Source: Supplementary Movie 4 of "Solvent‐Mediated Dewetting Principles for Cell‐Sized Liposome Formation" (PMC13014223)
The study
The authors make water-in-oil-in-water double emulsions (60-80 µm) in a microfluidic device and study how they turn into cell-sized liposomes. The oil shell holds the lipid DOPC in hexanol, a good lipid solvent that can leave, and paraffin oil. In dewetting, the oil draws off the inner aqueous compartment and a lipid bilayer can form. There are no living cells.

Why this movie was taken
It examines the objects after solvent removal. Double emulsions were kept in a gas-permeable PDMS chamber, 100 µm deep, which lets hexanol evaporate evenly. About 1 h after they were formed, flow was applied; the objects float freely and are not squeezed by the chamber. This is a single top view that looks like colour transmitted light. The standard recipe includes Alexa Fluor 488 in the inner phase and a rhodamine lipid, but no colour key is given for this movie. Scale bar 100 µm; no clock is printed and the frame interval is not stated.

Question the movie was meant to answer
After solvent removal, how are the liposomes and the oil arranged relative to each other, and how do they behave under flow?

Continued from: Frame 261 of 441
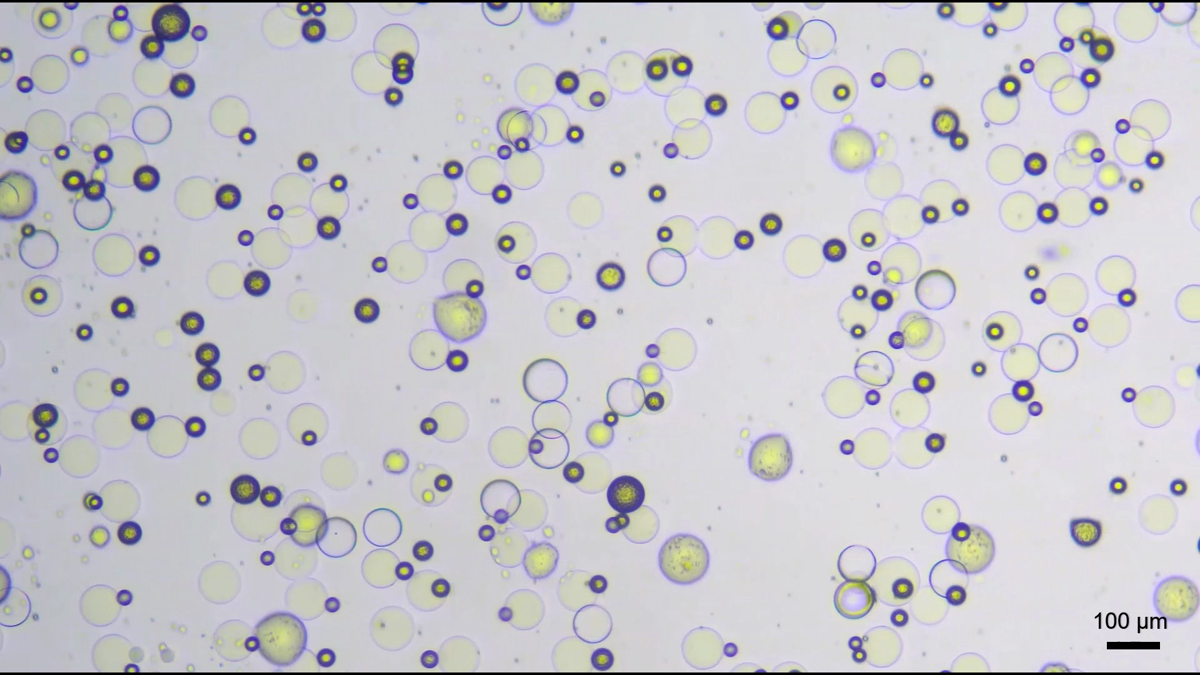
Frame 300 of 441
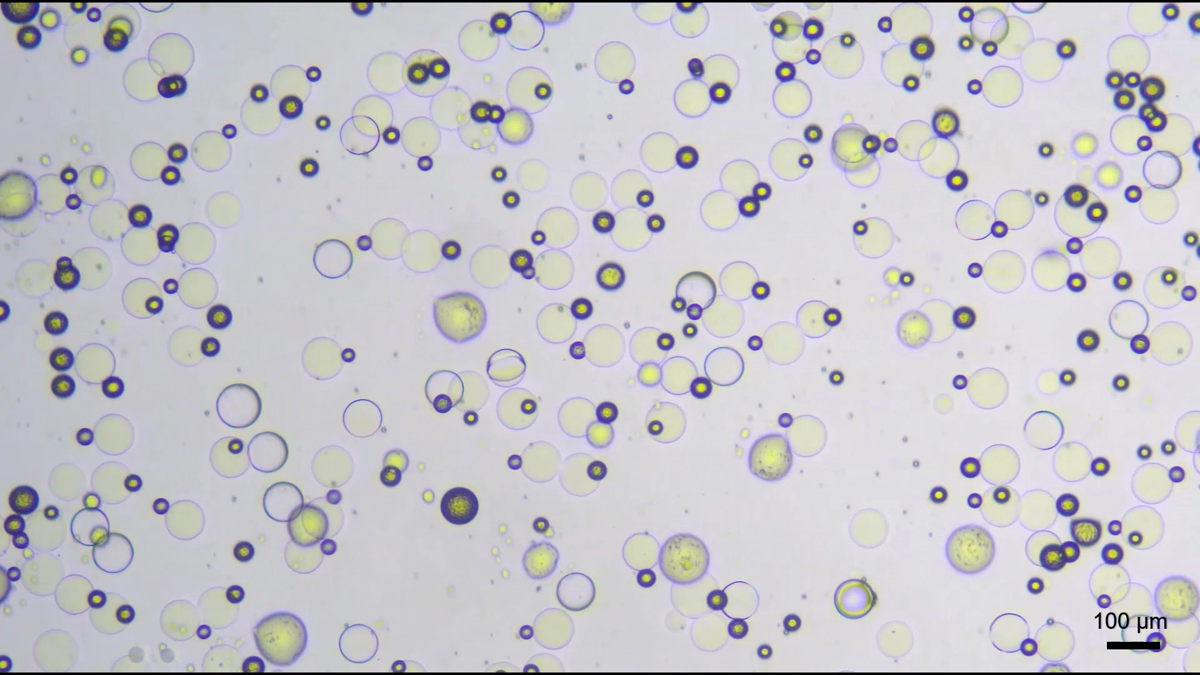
Bound oil pockets can change orientation without leaving their liposomes. One tinted liposome travels about 620 µm while the small drop behind it swings from nearly straight behind toward its flank. Their centres stay about 55 µm apart, unlike the untinted ring that earlier left its neighbouring drop behind. Either the whole pair rotates or the pocket slides over the surface. A nearby column of three free drops advances only about 255-270 µm.

Another tinted liposome with its drop in front passes over the column's last member and pulls clear with the pocket still leading. The column's lower two drops stay close together and unmerged, so the pair probably passed at another depth.

A drifting untinted ring has a curved band across its interior, which changes from a slanted strip to a lens-like shape while the outline stays round. It is probably an emulsion whose oil is unevenly spread, seen from changing angles as it turns. The arrested ring stays put and its tinted inner band is now broad and even all round, so the change after arrest has lasted. I see no rupture among the followed liposomes.

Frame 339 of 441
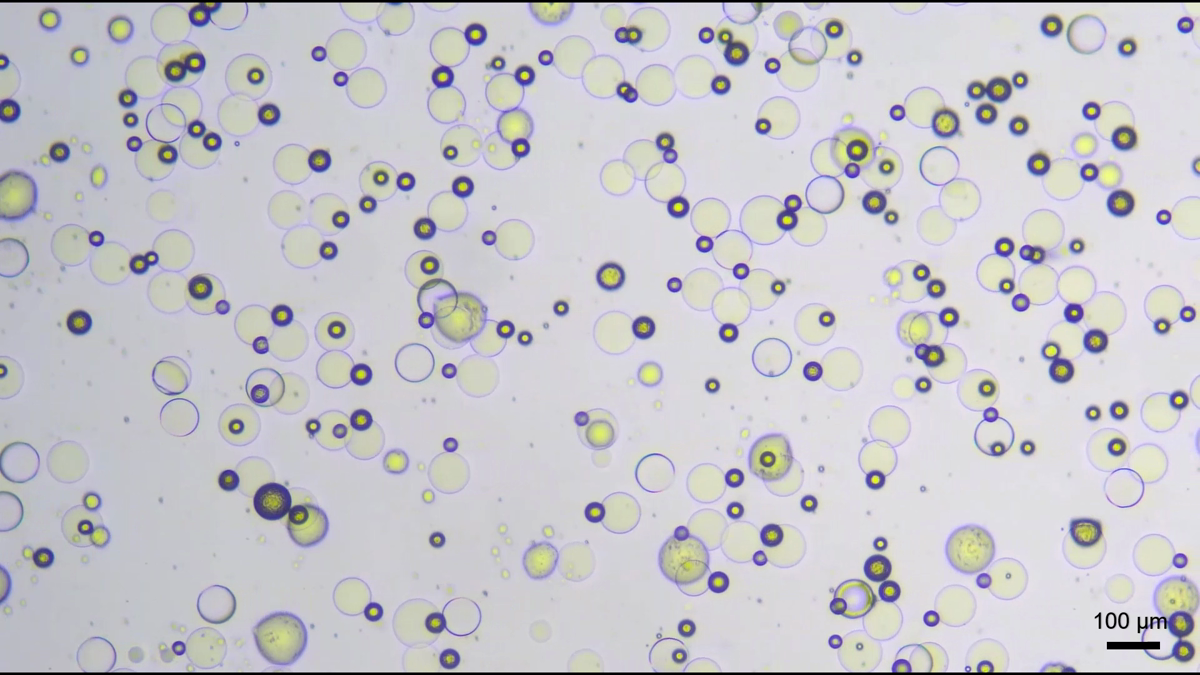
A few untinted rings also seem to travel with oil. One with a small drop inside its outline travels about 330 µm and the drop keeps nearly the same place, even as a faster untinted ring overtakes them. This fits a small attached droplet, though a slow overlap is not excluded. The overtaking ring covers about 620 µm and is the one with the curved inner band, which is still present, so its oil has not gathered into a bead.

By contrast, another untinted ring passes a free drop, which slips from its leading to its trailing side and falls well behind.

Stuck material obstructs some traffic: a third untinted ring reaches a grainy body, slows to roughly half speed and skirts its edge, suggesting contact, with no visible rupture. The largest oil drop, about 70 µm wide, passes another grainy body unmerged. In a 100 µm chamber there is little room to cross above it, so that body may be flattened on the wall, or a lipid-coated interface resisted fusion. The arrested, thick-rimmed ring remains stuck.

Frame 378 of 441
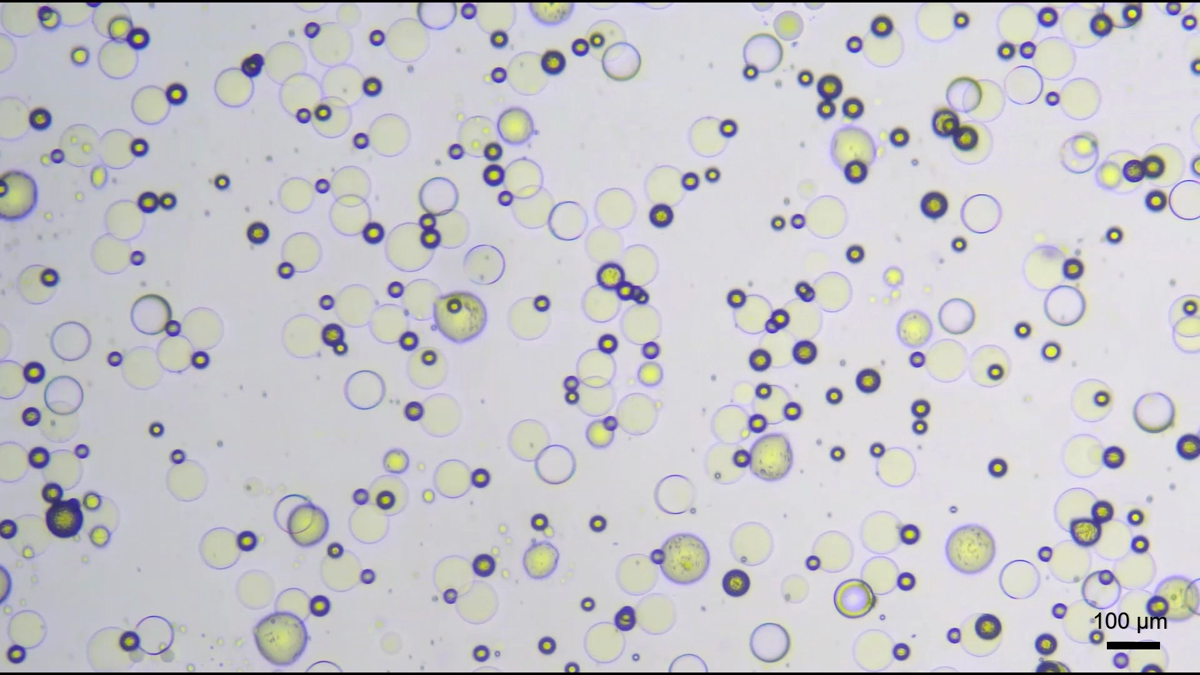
A drop inside a liposome's outline is not by itself proof of bound oil. Within part of this interval one tinted liposome slides off such a drop, covering about 260 µm while the drop covers only about 100 µm, so that oil merely overlapped it. Another tinted liposome moves in step with the drop in its outline: both travel about 260 µm, crossing a stationary and probably wall-stuck oil drop, while a nearby free drop covers about 100 µm. That oil is probably a genuine residual pocket.

The untinted ring slowed at the grainy body appears to have broken free. After lingering there, it moves on, about 530 µm in all, still round, so any contact was weak and reversible.

Three free drops advance about 310 µm as a rearranging cluster past another stationary drop without fusing, again consistent with DOPC-stabilised surfaces. The arrested, thick-rimmed ring remains fixed, and I see no rupture among the liposomes followed.

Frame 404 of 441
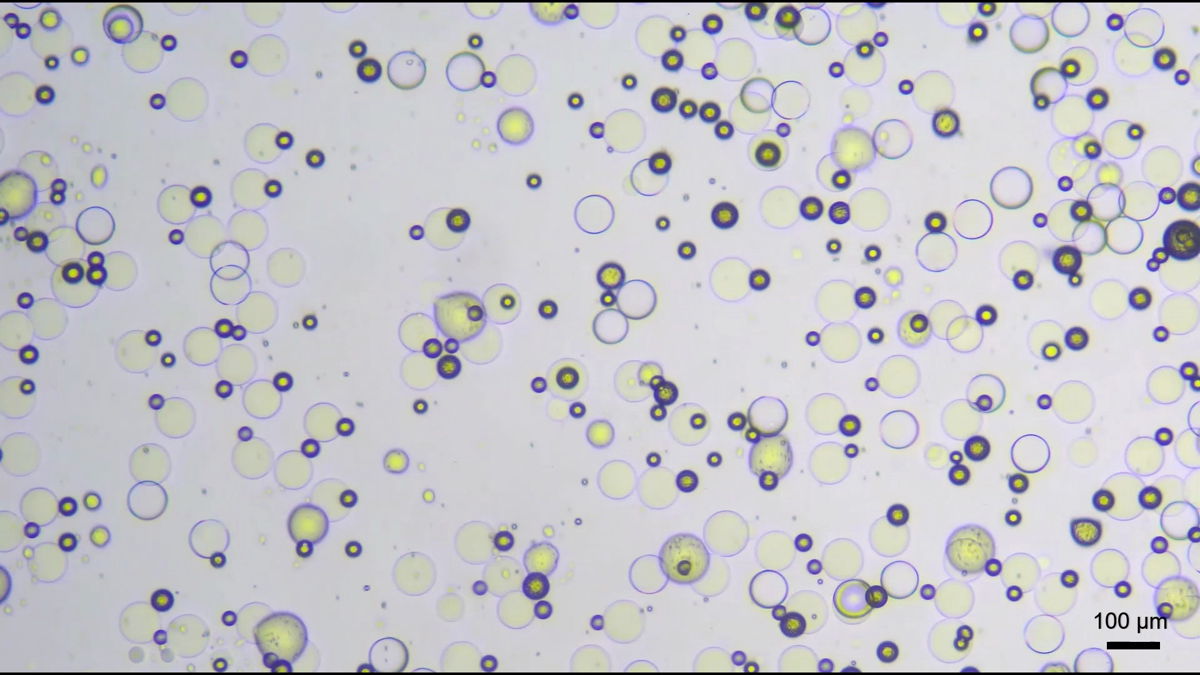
The two kinds of oil now part company most clearly beside a slow doublet of free drops. A tinted liposome with oil inside its outline gains on them: liposome and pocket each travel about 470 µm with nearly unchanged offset, against about 190 µm for the doublet, so this oil is probably attached.

Later, an untinted ring and a small drop advance about 380-400 µm together, and the drop moves from the ring's trailing edge to well inside its outline. That looks like a pocket on the ring, but over the last frames the same drop keeps a nearly constant offset from a tinted liposome just behind and beside it in the picture, so it more probably belongs to that liposome and the ring merely overlaps it.

Free oil drops still rearrange without fusing. The compact trio stretches into a row along the flow, with a fourth behind, and a small drop crosses a stuck grainy body and emerges separate. Lipid-coated surfaces or different depths would explain this. Stuck bodies remain fixed, and I see no rupture among the liposomes followed.

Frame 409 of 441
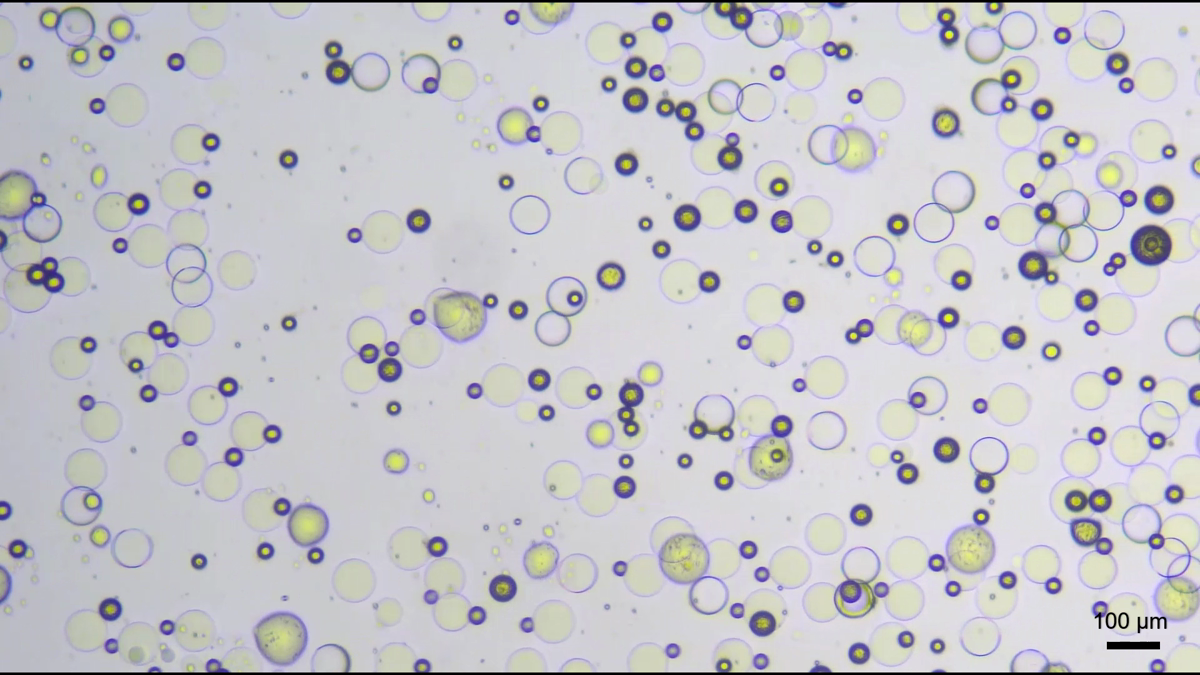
Where oil is bound, stuck material does not pull it off its liposome. A tinted liposome and its leading drop cross a stuck grainy body and clear most of it, both advancing about 100-110 µm. Another crosses a stationary, probably wall-stuck drop with its own drop still trailing; both partners move about 115-120 µm. Neither pair loses its oil.

An untinted ring shows the opposite case: it advances about 130 µm and slides over a small drop that covers only about 60 µm. That drop now sits inside its outline, but the speed difference marks it as free of the ring. The drop seen earlier within another untinted ring also moves across it, about 125 µm against 110 µm, while it stays at the same distance, about 52 µm, from the tinted liposome touching it. It is probably that liposome's pocket.

Beside the arrested, thick-rimmed ring, a passing untinted ring slows to about 75 µm and shifts sideways, suggesting contact, while one oil drop moves into the arrested ring's outline and a tinted liposome brings up its own leading drop behind it. I see no rupture.

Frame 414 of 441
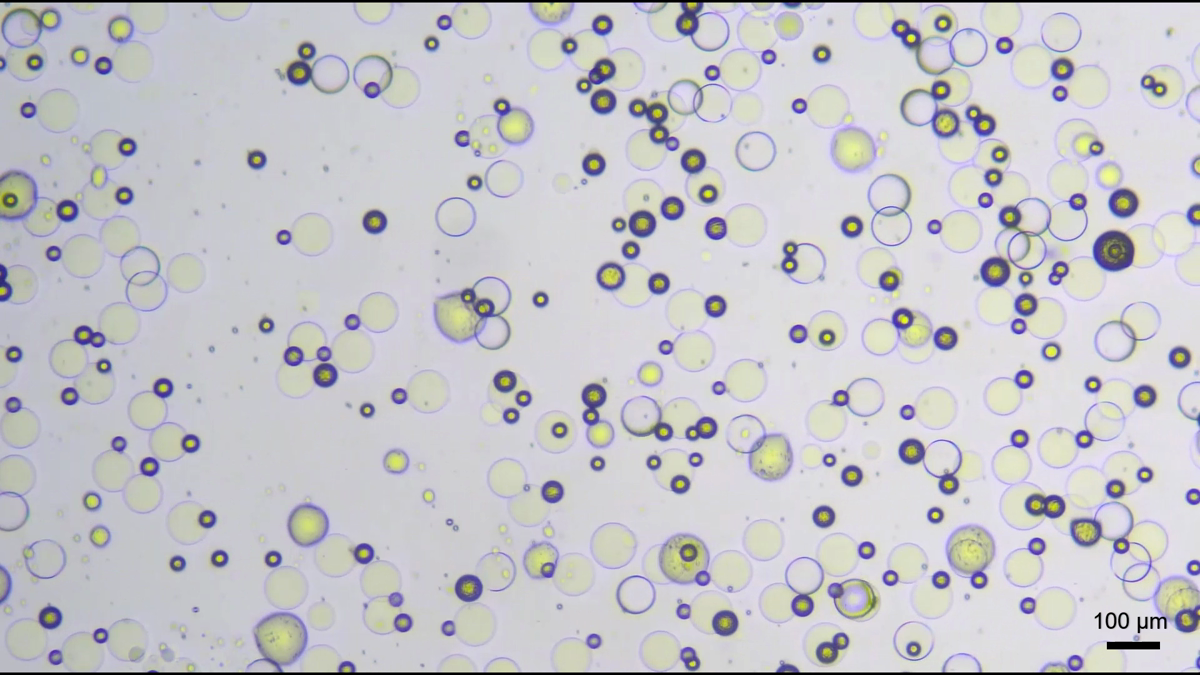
The arrested, thick-rimmed ring captures neither free nor bound oil. The drop that had moved into its outline exits downstream after travelling about 90 µm. A second, smaller drop crosses to its downstream edge, about 85 µm, leading a tinted liposome at nearly constant spacing, so it is probably that liposome's pocket and the pair passes over the obstacle intact. The untinted ring that had brushed past also moves away, about 110 µm, still round. The arrested ring keeps its thick inner band, consistent with retained oil.

Drops now separate from two untinted rings. One ring advances about 140 µm and leaves behind the small drop in its outline, which covers only about 65 µm. In the other, the creeping drop reaches the leading edge, about 145 µm against 115 µm, while still touching the neighbouring tinted liposome, so it probably belongs to the liposome and not to the ring.

A tinted liposome and its leading drop cross a stuck globule, both advancing about 130 µm. I see no rupture among those followed.

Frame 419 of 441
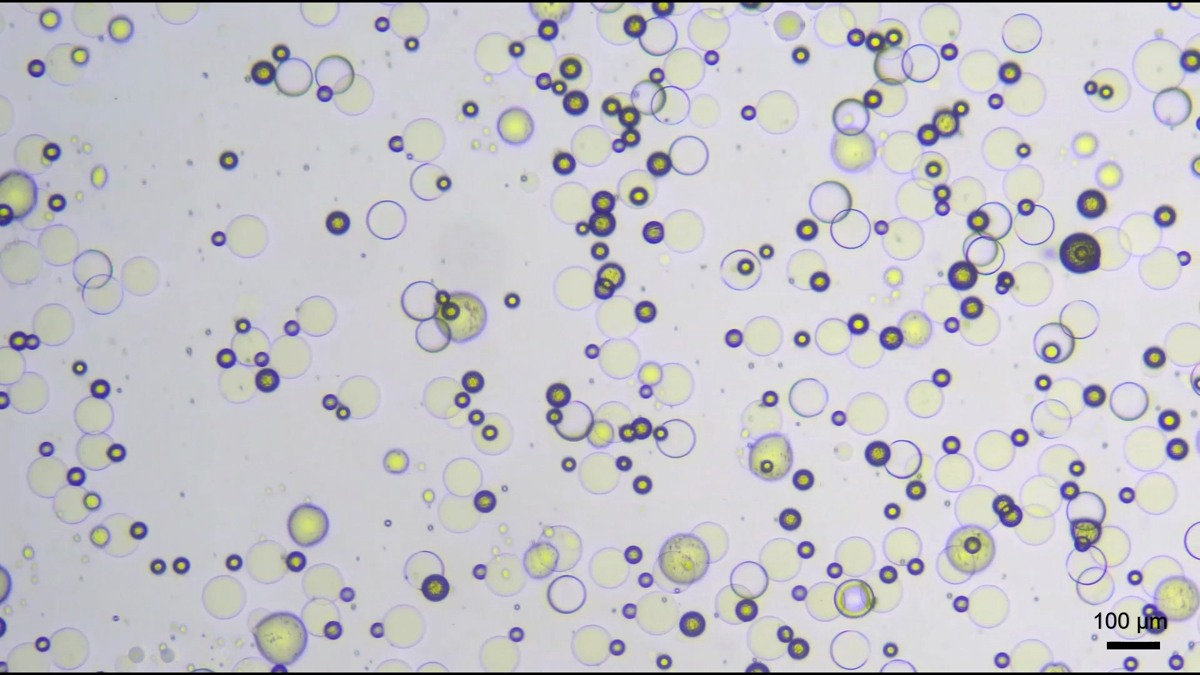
The same liposome can hold one oil drop while slipping off another, so an outline shared in projection says little about attachment. Near a stuck globule, a tinted liposome and its leading drop both advance about 120 µm, whereas a drop that lay inside its outline covers only about 45 µm and is left behind. The leading oil is probably the residual pocket; the other was not bound to it.

Untinted rings again pass oil that is not theirs. Two cross a stuck grainy body, advancing about 110-130 µm, while two small drops at its edge cover only about 45-60 µm; one drop goes from the leading to the trailing side of its ring. Another untinted ring slides over a stationary, probably wall-stuck drop. The creeping drop pulls clear ahead of its ring but remains against the tinted liposome, swinging from the trailing side toward its flank, as a reorienting bound pocket would.

A free-drop doublet rotates without visibly fusing. The arrested ring stays put, and I see no rupture.

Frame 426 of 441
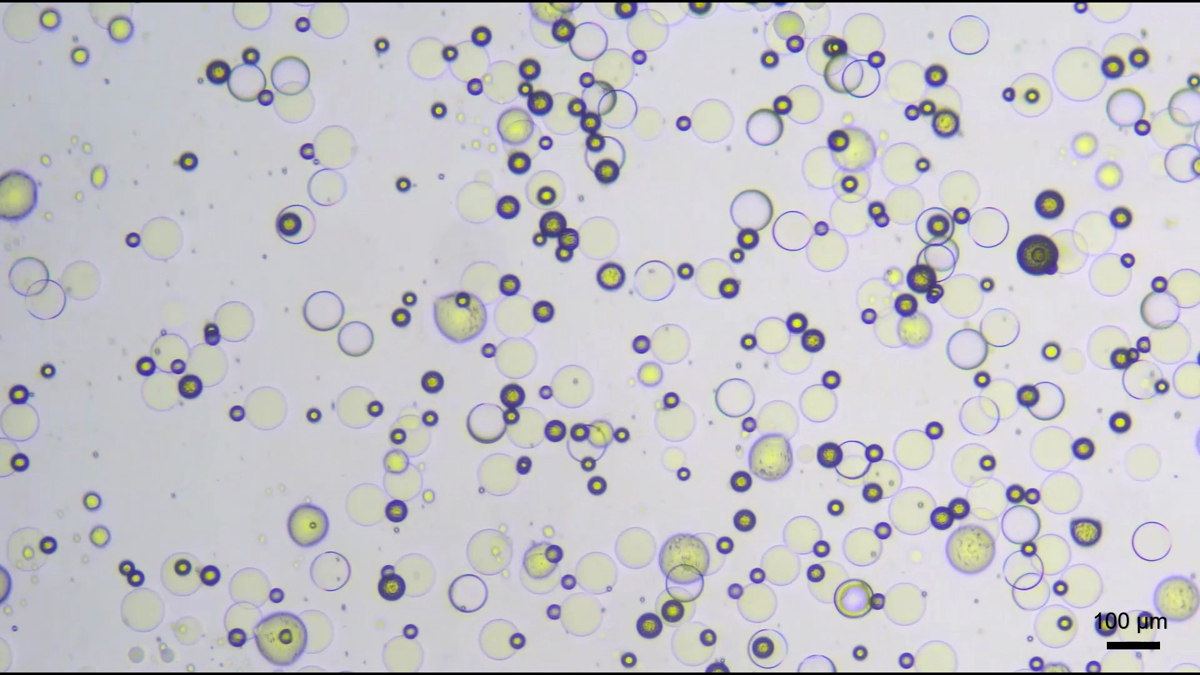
One untinted ring now keeps station with the largest nearby oil drop. Both advance about 75-80 µm and their centres stay about 60 µm apart, roughly the distance at which their edges touch, whereas other untinted rings travel about 100-175 µm. A drop attached to the ring would fit, as would a ring resting against slower oil. A second untinted ring overlapping the first moves about 95 µm and closes on the same drop, so it is riding over it.

Most untinted rings are not restrained this way. One slides completely off the stationary, probably wall-stuck drop, leaving the drop in place. Another passes two drops that move only about 80-85 µm, and two more leave a stuck grainy body, still round. These passing contacts show little adhesion.

A tinted liposome, by contrast, keeps its drop at the trailing flank: both advance about 200-205 µm, so this oil is probably bound.

The free-drop doublet keeps rotating; its lower member swings into the lead and the drops begin to part without fusing, consistent with lipid-coated surfaces. The arrested ring stays put, and I see no rupture among those followed.

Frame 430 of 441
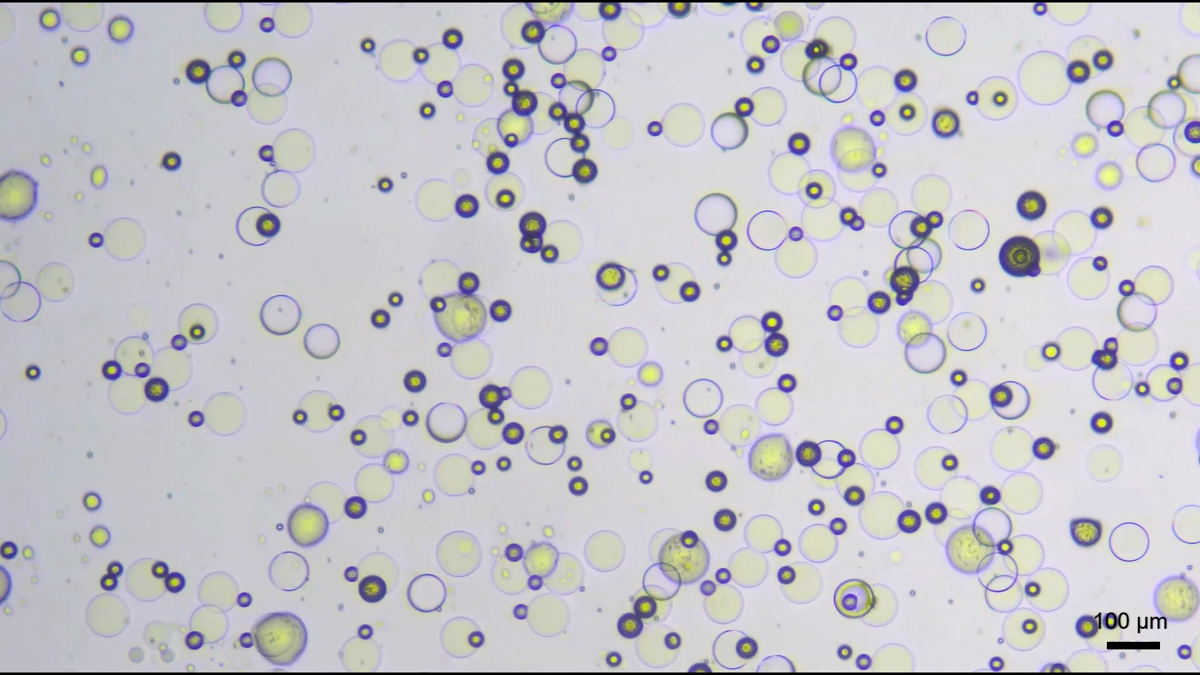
Oil drops now fall behind most untinted rings while bound oil keeps pace with tinted liposomes. Two untinted rings that had a drop near their centres advance about 60-75 µm against 30-40 µm for the drops, which end at their trailing sides. Beside the large drop the two overlapping rings differ: one gains on it, about 43 µm against 32 µm, while the other stays about 60 µm from its centre. The first is passing free oil; the second may be attached to the drop or resting against it.

By contrast, a tinted liposome's leading drop enters the arrested, thick-rimmed ring's outline while both partners travel about 50-55 µm with little change in spacing. Another pair moves about 75-80 µm and its small drop overlaps a slower free drop; whether they merge is unresolved.

One free-drop doublet opens a clear gap, and another rotates without fusing, consistent with lipid-coated surfaces and weak adhesion. I see no rupture among those followed.

